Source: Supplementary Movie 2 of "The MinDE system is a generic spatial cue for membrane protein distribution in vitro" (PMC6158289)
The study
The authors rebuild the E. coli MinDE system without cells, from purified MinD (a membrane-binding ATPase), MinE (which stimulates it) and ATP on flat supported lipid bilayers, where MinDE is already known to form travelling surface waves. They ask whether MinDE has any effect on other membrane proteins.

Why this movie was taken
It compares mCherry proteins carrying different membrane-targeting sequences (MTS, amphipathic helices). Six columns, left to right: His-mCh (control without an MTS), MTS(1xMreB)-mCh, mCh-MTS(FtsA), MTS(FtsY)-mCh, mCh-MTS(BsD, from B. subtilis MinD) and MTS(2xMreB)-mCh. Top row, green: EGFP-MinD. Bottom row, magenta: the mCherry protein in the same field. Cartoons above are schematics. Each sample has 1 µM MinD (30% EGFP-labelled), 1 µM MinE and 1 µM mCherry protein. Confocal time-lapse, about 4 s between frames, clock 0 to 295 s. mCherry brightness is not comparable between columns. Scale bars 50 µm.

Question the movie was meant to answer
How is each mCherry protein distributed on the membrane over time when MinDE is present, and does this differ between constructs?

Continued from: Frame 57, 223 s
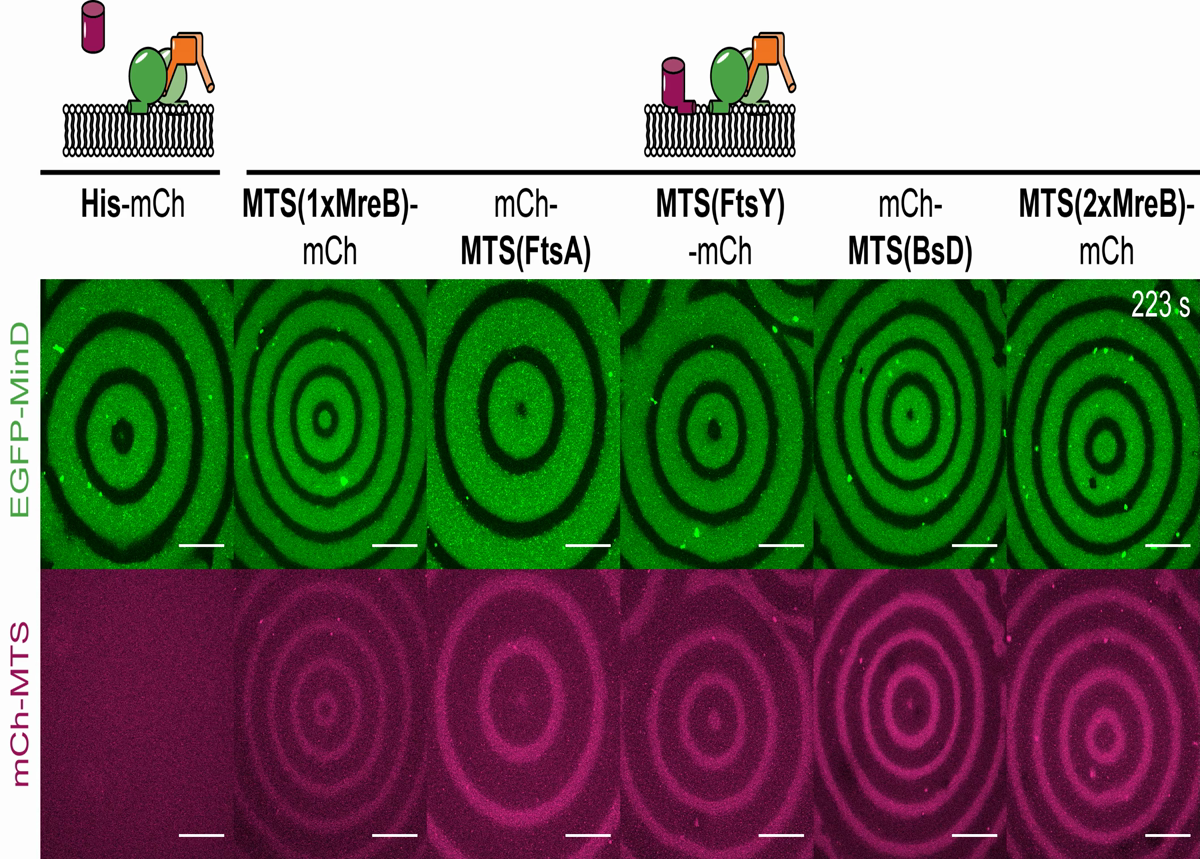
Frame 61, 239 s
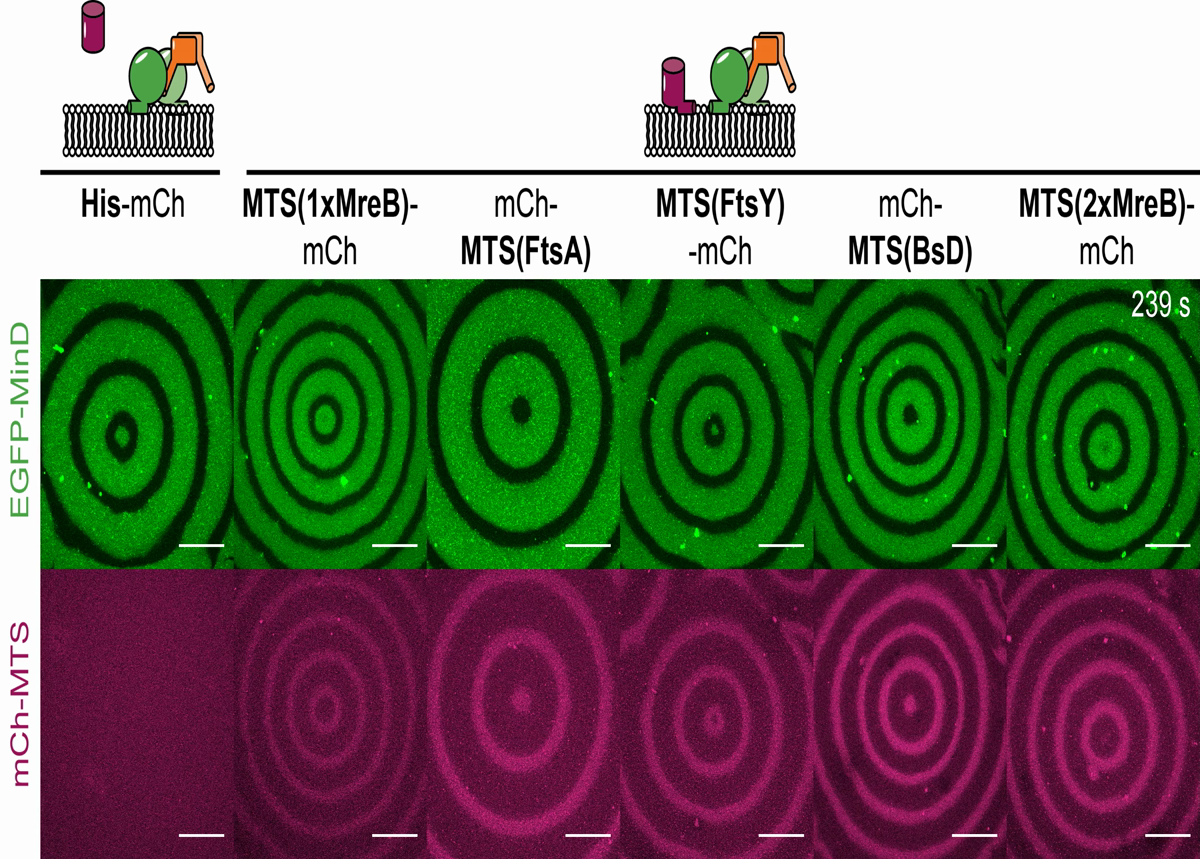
The FtsY pacemaker launches its third wave: MinD reappears as a speck in the gap by about 235 s and forms a small bright core by 239 s, a little over 90 s after its last return. The FtsY mCherry spot is only beginning to hollow, consistent with loss that follows MinD by a few seconds. MinD also forms a distinct core in the His gap, about 100 s after its previous return, while His-mCh stays uniform.

FtsA and BsD are still releasing MinD. Both gaps widen, to roughly 20 and 15 µm, and each mCherry speck becomes a clear spot far inside its nearest ring, so both helices reoccupy this membrane for another cycle. The 2xMreB core shows a first hint of central thinning, in keeping with its cycle of about 87 s, and the 1xMreB core simply expands.

The small 2xMreB hole stays put while the expanding trough reaches it, and its mCherry dot merges into the ring as a bulge. A fixed position favours a local membrane irregularity over a travelling wave feature.

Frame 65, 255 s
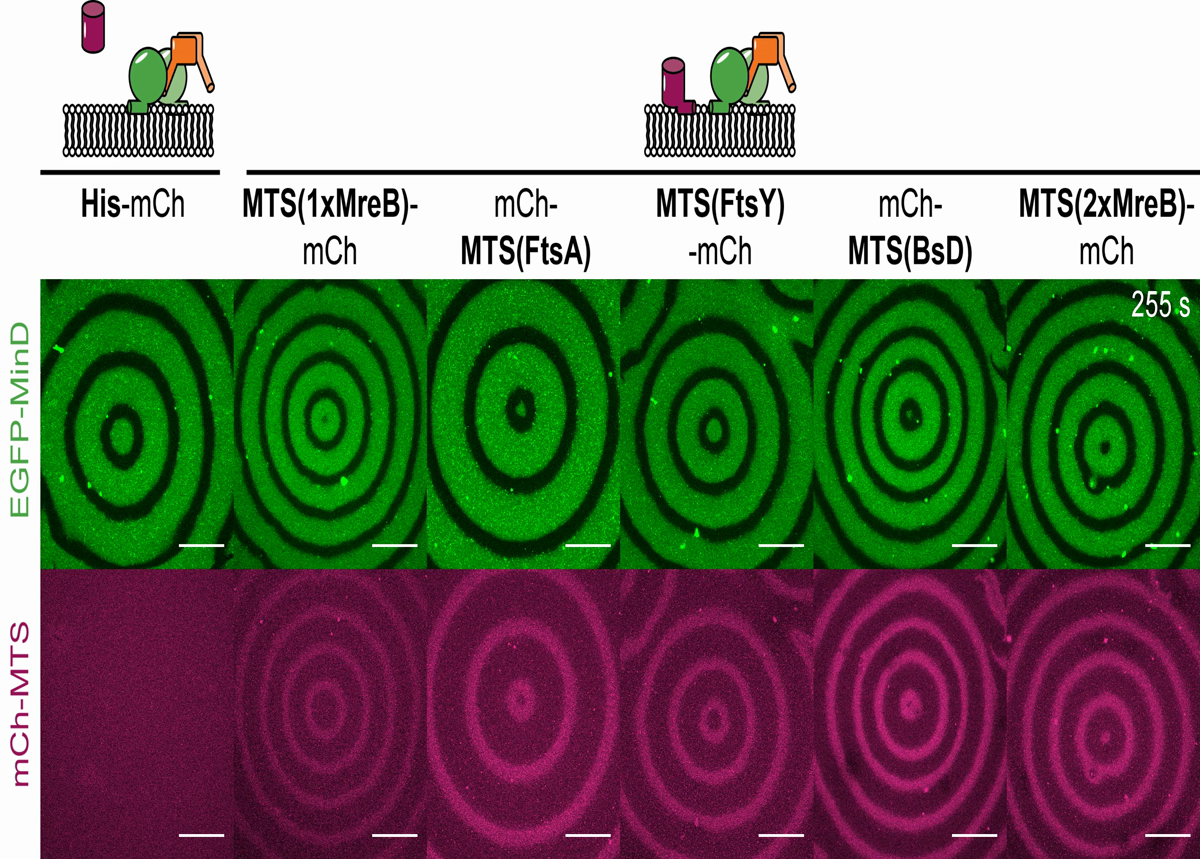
The FtsA pacemaker launches its third wave. MinD reappears as a speck in the gap by 247 s and is a distinct core by 251 to 255 s, about 105 s after its previous return. The mCh-MTS(FtsA) spot first dims in the middle at 251 s and is hollow at 255 s, so its loss again trails MinD's arrival by about one frame. In the FtsY sample the MinD core fills out and the mCherry spot becomes a clear ring, completing its third clearing.

BsD is just behind: its gap widens, the mCherry patch enlarges, and sparse MinD is returning, with mCherry starting to dim in the middle. The 2xMreB pacemaker enters its next release, still on its rhythm of about 87 s, and a small mCherry spot returns in the new gap. MinD also starts to thin at the 1xMreB centre. The His core grows beneath uniform His-mCh.

The mCherry bulge at the fixed 2xMreB hole now looks like a small loop, as a bright MinD spot grows within it.

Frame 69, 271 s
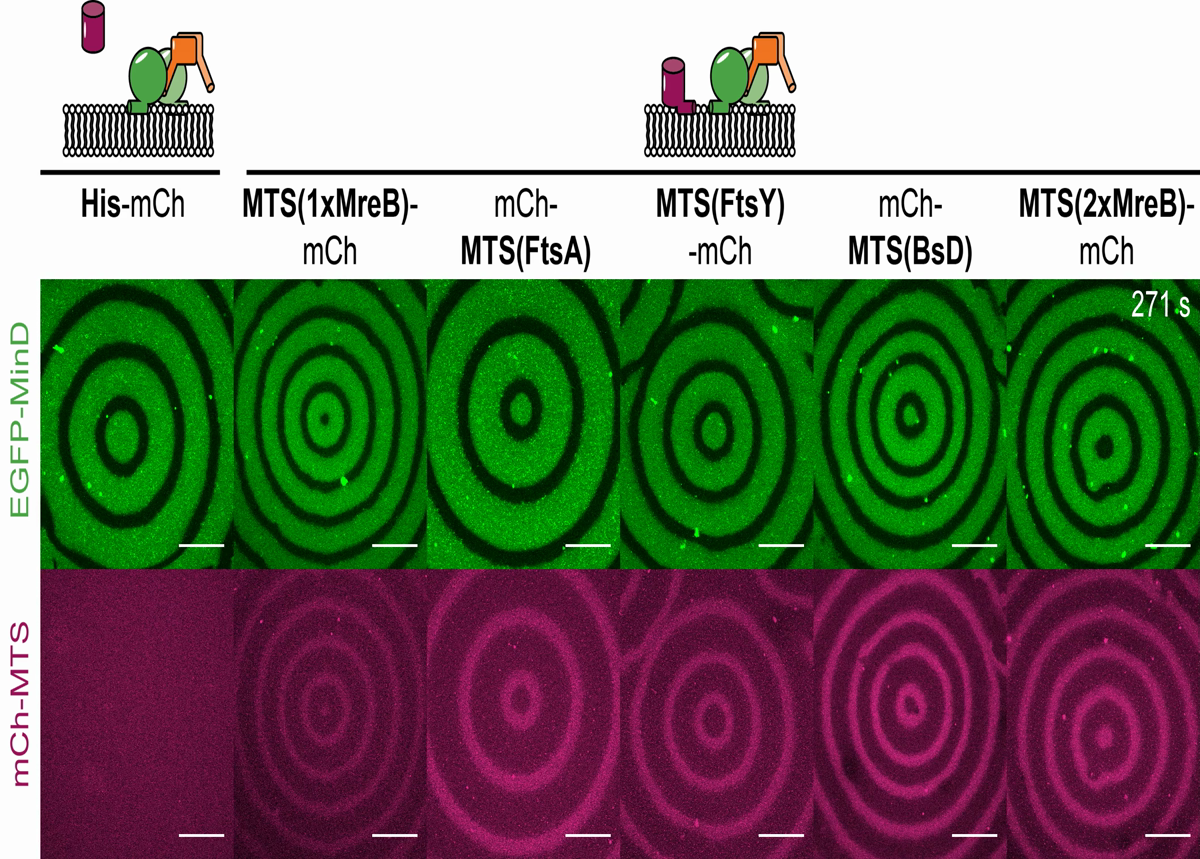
The BsD pacemaker launches its third wave. The sparse MinD seen at 255 s builds into a distinct core by about 263 s, close to 95 s after its previous return, and the solid mCh-MTS(BsD) patch hollows into a lopsided ring. The core is irregular for a third cycle, again beside the fixed MinD-bright speck where mCherry stays low, so a spot on the membrane that holds MinD probably distorts both patterns.

The MreB samples are in release. The 2xMreB gap widens and its mCherry spot enlarges without MinD return. The 1xMreB core opens from about 260 s into a small gap by 271 s, about 85 s after its last release, with at most a trace of mCherry.

The FtsA and FtsY cores expand, making the depleted mCherry centres clearer. FtsA's outer trough still advances at about 0.45 µm per second, as at the start, so the reaction shows no sign of running down. His-mCh stays uniform around its growing MinD core.

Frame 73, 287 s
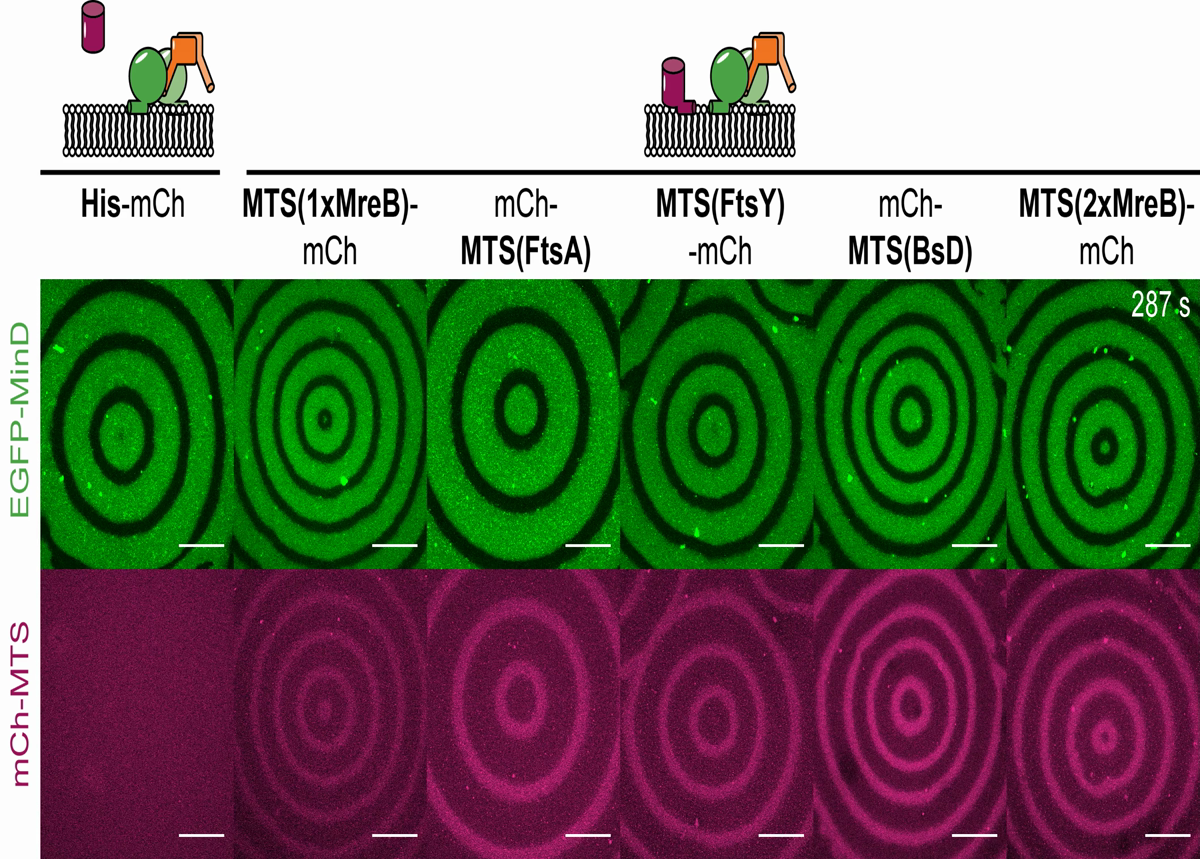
The 2xMreB pacemaker launches its fourth wave: MinD returns as a small core in its gap by about 279 to 283 s, and the mCherry spot has hollowed by 287 s. This return comes about 88 s after the last, matching the earlier intervals of 86 to 87 s, so the cycle is steady. The 1xMreB gap opens into a distinct hole with a faint mCherry spot inside, so this helix again reoccupies freed membrane, and a MinD speck is just appearing there.

The BsD core fills out and becomes rounder, and its lopsided mCherry patch becomes a cleaner ring, as in the previous cycle. The FtsA core widens from about 23 to 36 µm, with mCherry depleted beneath it and enriched in the surrounding trough.

MinD shows a first hint of central thinning in the His and FtsY cores, close to when their rhythms predict release. His-mCh stays uniform, so patterning still requires a membrane-binding helix, but detachment and short-range displacement remain unseparated.

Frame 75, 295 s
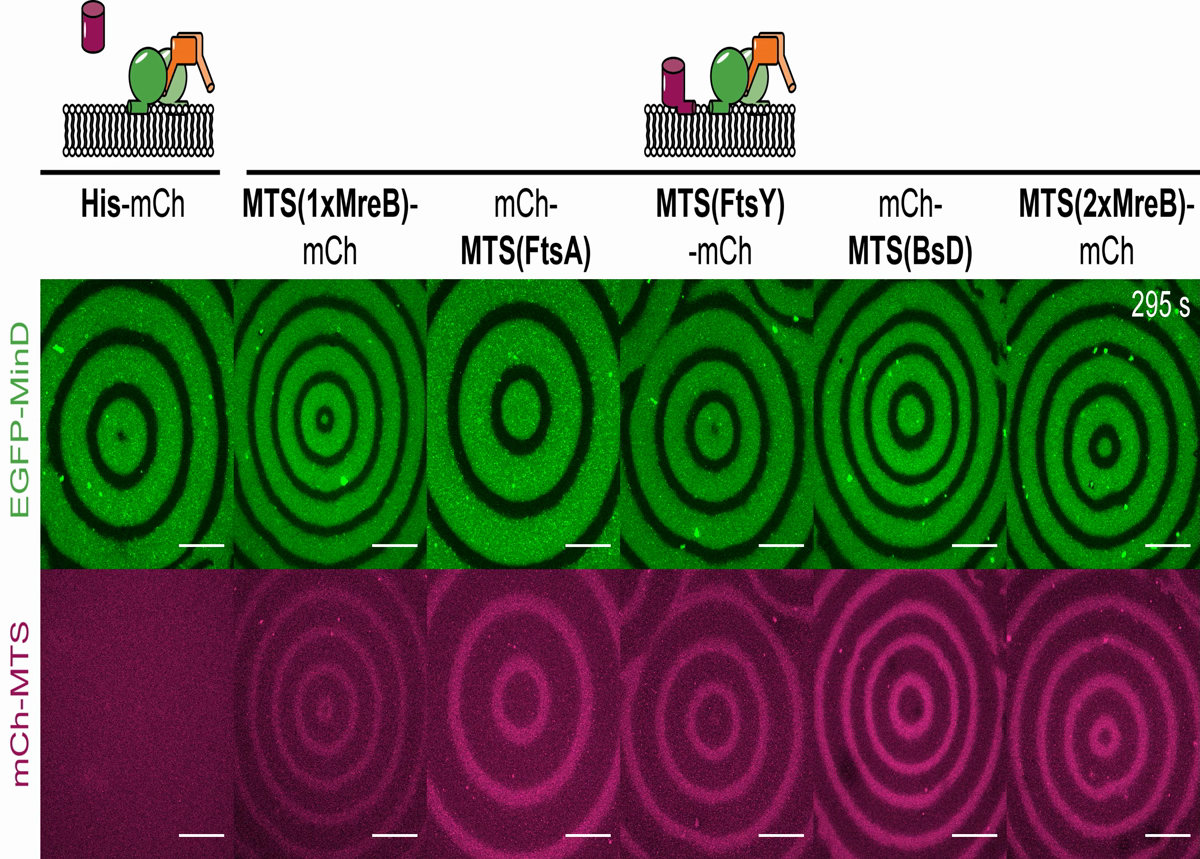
The His and FtsY pacemakers begin another release, with MinD leaving a small gap in the His core and a pinpoint in the FtsY core by 295 s, about 100 s and 90 s after their last releases. His-mCh stays uniform, and the FtsY gap is still too small for clear mCherry return. In the 2xMreB sample the MinD core expands and the mCherry ring around it widens, completing the fourth clearing of this membrane. MinD also forms a small core in the 1xMreB gap, about 85 s after its last return, and the faint mCherry spot there appears to hollow. The FtsA and BsD cores keep expanding within their mCherry rings.

Over 295 s, all five helices repeatedly occupied membrane that MinD vacated and lost it when dense MinD returned, whereas the control never patterned. This supports general, reversible exclusion, probably through competition for membrane by dense MinDE. The movie cannot show whether excluded proteins detach or shift sideways, and moving rings alone do not prove net transport.

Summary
MinD and MinE turn ATP hydrolysis into repeated cycles of membrane binding and release. From other work, ATP-bound MinD binds lipid cooperatively, then MinE, which builds up toward the trailing edge, triggers its hydrolysis and detachment (PMC3854456). Here, target waves were already running at 0 s and still running at 295 s, travelling outward from pacemaker centres that released and rebound MinD on steady cycles of about 85 to 105 s, depending on the sample.

The mCherry proteins with a helix followed this cycle in reverse. They gathered in each newly opened central gap and were cleared when MinD rebound. In the 2xMreB sample, half of the central signal was lost near 22, 108, 194 and 281 s; in FtsA near 44, 149 and 253 s; in FtsY near 55, 147 and 240 s; and in BsD near 69, 163 and 259 s. 1xMreB did the same more faintly. Each mCherry ring then moved outward with its MinD-poor trough. His-mCh stayed uniform while its own MinD cycled. Dense membrane-bound MinDE probably limits the space available to other peripheral proteins.

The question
The movie answers this clearly for distribution. All five helix-bearing proteins form moving rings opposite to MinD, enriched in its troughs and depleted under its bands, throughout the recording. His-mCh shows no measurable response to MinD, so patterning requires a membrane-binding helix. The difference between helices is only partly answered: the pattern is the same, contrast looks strongest for BsD and weakest for 1xMreB, but brightness is not comparable between columns. This movie has no control without MinDE, but Supplementary Movie 1 of the same study shows mCh-MTS(BsD) without rings when MinDE is absent. The movie does not show whether proteins detach or shift sideways, nor whether they undergo net transport. In Supplementary Movie 4, lipid-anchored streptavidin is also patterned, which favours lateral movement for anchored proteins but does not settle it for these reversible binders.

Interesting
First, mCherry trails MinD by about one frame, roughly 3 to 4 s, both when MinD leaves and when it returns, so it peaks just before the next front. A simple short delay fits nearly all of the signal without a threshold MinD density. At the rear, lingering MinE may slow rebinding; at the front, exclusion may take a few seconds or protein may be pushed ahead. I am confident of the order but not the cause, since the channels may be recorded at slightly different times. Fast simultaneous TIRF imaging, with MinE labelled too, would test it.

Second, central mCherry spots appear tens of micrometres from the nearest ring within about 15 s (FtsA, by 127 s), suggesting refilling from solution or from residual protein nearby. I am fairly confident that the distant ring is not the source, because even lipids diffuse too slowly. Single-molecule tracking, or bleaching the membrane just before a gap opens, would separate rebinding from diffusion.

Third, FtsA and BsD cycle at similar periods, about 105 and 95 s, yet FtsA's bands are nearly twice as widely spaced (about 47 against 25 µm), and its waves travel faster (about 0.45 against 0.3 µm per second). A passenger effect is possible, but the control lies between them, and 1xMreB, with the faintest pattern, matches BsD's spacing. With one field each, sample variation is likelier. Replicates with titrated mCherry protein would decide.

